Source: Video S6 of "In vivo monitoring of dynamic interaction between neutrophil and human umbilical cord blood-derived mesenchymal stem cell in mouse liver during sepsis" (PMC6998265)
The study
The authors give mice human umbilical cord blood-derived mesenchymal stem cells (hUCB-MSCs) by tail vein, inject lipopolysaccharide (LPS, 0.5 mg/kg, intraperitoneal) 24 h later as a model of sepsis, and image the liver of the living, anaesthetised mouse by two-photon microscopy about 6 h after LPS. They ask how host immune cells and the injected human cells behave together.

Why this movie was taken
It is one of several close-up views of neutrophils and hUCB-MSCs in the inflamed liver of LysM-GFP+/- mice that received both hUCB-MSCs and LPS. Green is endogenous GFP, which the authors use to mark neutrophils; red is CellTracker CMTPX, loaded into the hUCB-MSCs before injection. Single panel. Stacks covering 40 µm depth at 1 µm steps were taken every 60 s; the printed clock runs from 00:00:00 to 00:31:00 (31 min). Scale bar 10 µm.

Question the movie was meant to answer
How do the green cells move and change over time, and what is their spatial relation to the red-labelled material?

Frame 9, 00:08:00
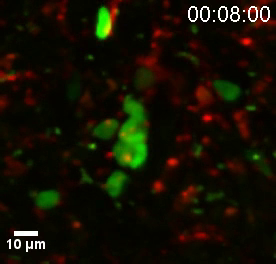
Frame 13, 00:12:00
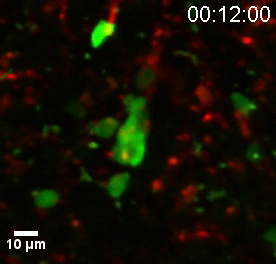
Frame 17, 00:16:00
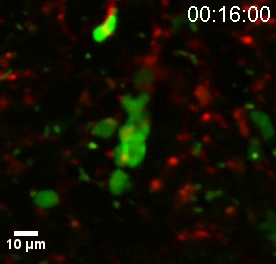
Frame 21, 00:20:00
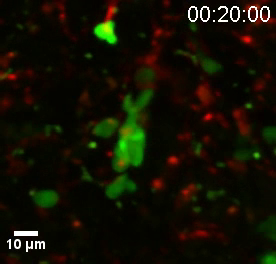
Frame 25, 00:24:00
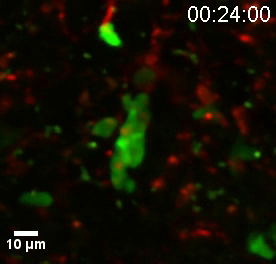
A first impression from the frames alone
The cluster hides a second dim body positive for both markers. Frames: as GFP withdraws from this flank, most clearly from about 16 to 23 min, it uncovers a stationary oval a few micrometres across with weak CMTPX and apparently faint GFP. It resembles the dim body above the cluster. GFP covers it again from 24 min. The notes call it CMTPX material, but its faint GFP and rounded outline could mean a dim cell. Inference: the group may be gathered on and between resident or monocyte-derived phagocytes holding MSC label, so what looks like neutrophil uptake could be neutrophils lying on loaded macrophages.

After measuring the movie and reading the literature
Dim two-colour patch in a neutrophil clump
A dim patch with both host-cell green and stem-cell red dye really is present beside one clump of liver immune cells, but its red spot slid in from lower down instead of being uncovered in place, and one flat-projected example cannot show whether the patch is a separate cell or part of a neutrophil.

Cell identity cannot be tested here: there are no z-planes, lineage stains or unlabelled control, and there is one example. What follows is about one patch beside one cluster.

The first reader saw something real. At 19-23 min, when the bright cells thin to a neck, a rounded patch about 5 by 8 µm is exposed on its right. Green is 35 over a background of 8, and red 34-39 over 6-7. Leakage between channels is too small to make either. Blur fails: on the free side of the neck green drops to background in 10 pixels, while on the patch side it forms a shelf with its own edge. Its levels resemble the dim body above the cluster.

'Stationary and uncovered' is not right for the red. Green does not hide red in this projection, yet red at the later site is near zero for the first eight frames. A red focus appears lower on the flank at frame 6-7 and can be followed in 26 of 26 frames, travelling 3.3 µm after drift correction; six other red foci moved 0.2-0.9 µm. The green tells a different story: its upper outer edge stays within 3 pixels in all 13 frames sampled, and only the lower part retracts. So labelled material moved; a moving cell is not shown.

I favour a GFP-dim host cell with red material moving in or on it (about 0.45), closely followed by a dim lobe of one of the cluster's neutrophils (about 0.35), because the dim flank is continuous with the cluster at 11-15 min. Macrophage identity, and the idea that neutrophils sit on loaded macrophages, remain untested. Video S9 has one clear dim cell with red puncta, a match in 1 of 5 movies opened. Counts elsewhere are modest: 8 of 85 fixed red objects in S4 and 6 of 32 in S9 were clearly double positive.

The paper does not mention this body. Fig. 4b shows the cluster before exposure. Fig. 5 does report CMTPX inside CX3CR1+ host cells, called stellate cells, so label outside neutrophils is partly in the paper. The nearest published result, PMC3625565, already describes a LysM-GFP-dim, possibly monocytic cell holding MSC dye in marrow, and label transfer to macrophages is a known caution. What remains is a single liver case and a caution about scoring every red spot in this cluster as neutrophil uptake.

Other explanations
1) Thin or dim lobe of a neutrophil already in the cluster, with red cargo moving in it: about 0.35. For: dim flank continuous with cluster (frames 12-16), lower part retracts as the cluster reshapes, red travels unlike six tissue foci. Against: shelf of steady level and own edge at frames 20-24.
2) Free CMTPX-labelled fragment moving along the cluster, with thin green overlapping only in projection: about 0.12. For: red moves while the upper green edge does not. Against: rounded green patch is there with it.
3) Broad-band autofluorescence: about 0.06. For: S5 orange hepatocyte-like cells, R 50-63, G 28-29; no unlabelled control. Against: patch is small, G about equal to R, and its red moves separately.
4) Bleed-through, blur or compression alone: about 0.02; checks are against it, though chroma blocking is visible in red.

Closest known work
PMC3625565 (opened): nearest. LysM-GFP mice, red-tracker hMSCs, LPS, two-photon. Same: a GFP-dim cell holding MSC dye leaves a cluster; authors suggest monocytic but say lineage cannot be fixed, and raise debris-loaded phagocytes. Differs: calvarial marrow. Left as new: one liver example beside a neutrophil cluster, with the red shifting about 3 µm.
PMC3458305 (opened): label beyond lung is probably debris or phagocytosed MSC; no live imaging.
PMC2726631 (opened): MSC labels pass to tissue macrophages; local implants.
PMC6763726 (not opened, abstract): monocytes phagocytose complement-coated MSC.

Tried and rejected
Bleed-through and blur as full explanations. Green hiding a fixed red body: rejected by the rod and drift-corrected traces. Drift as the cause of red motion: removed; six other foci 0.2-0.9 µm. My own first claim that the whole body moves: withdrawn, because the upper green edge is steady. My first claim that S9's cell simply stays in place: narrowed; drift-corrected it shifts about 3.4 µm by frame 50, and the end of that track is unreliable because the reference spot was lost. Automatic counts across movies hit hepatocyte-like cells and overlaps, so not used as rates. S2 as no-dye control: unusable.

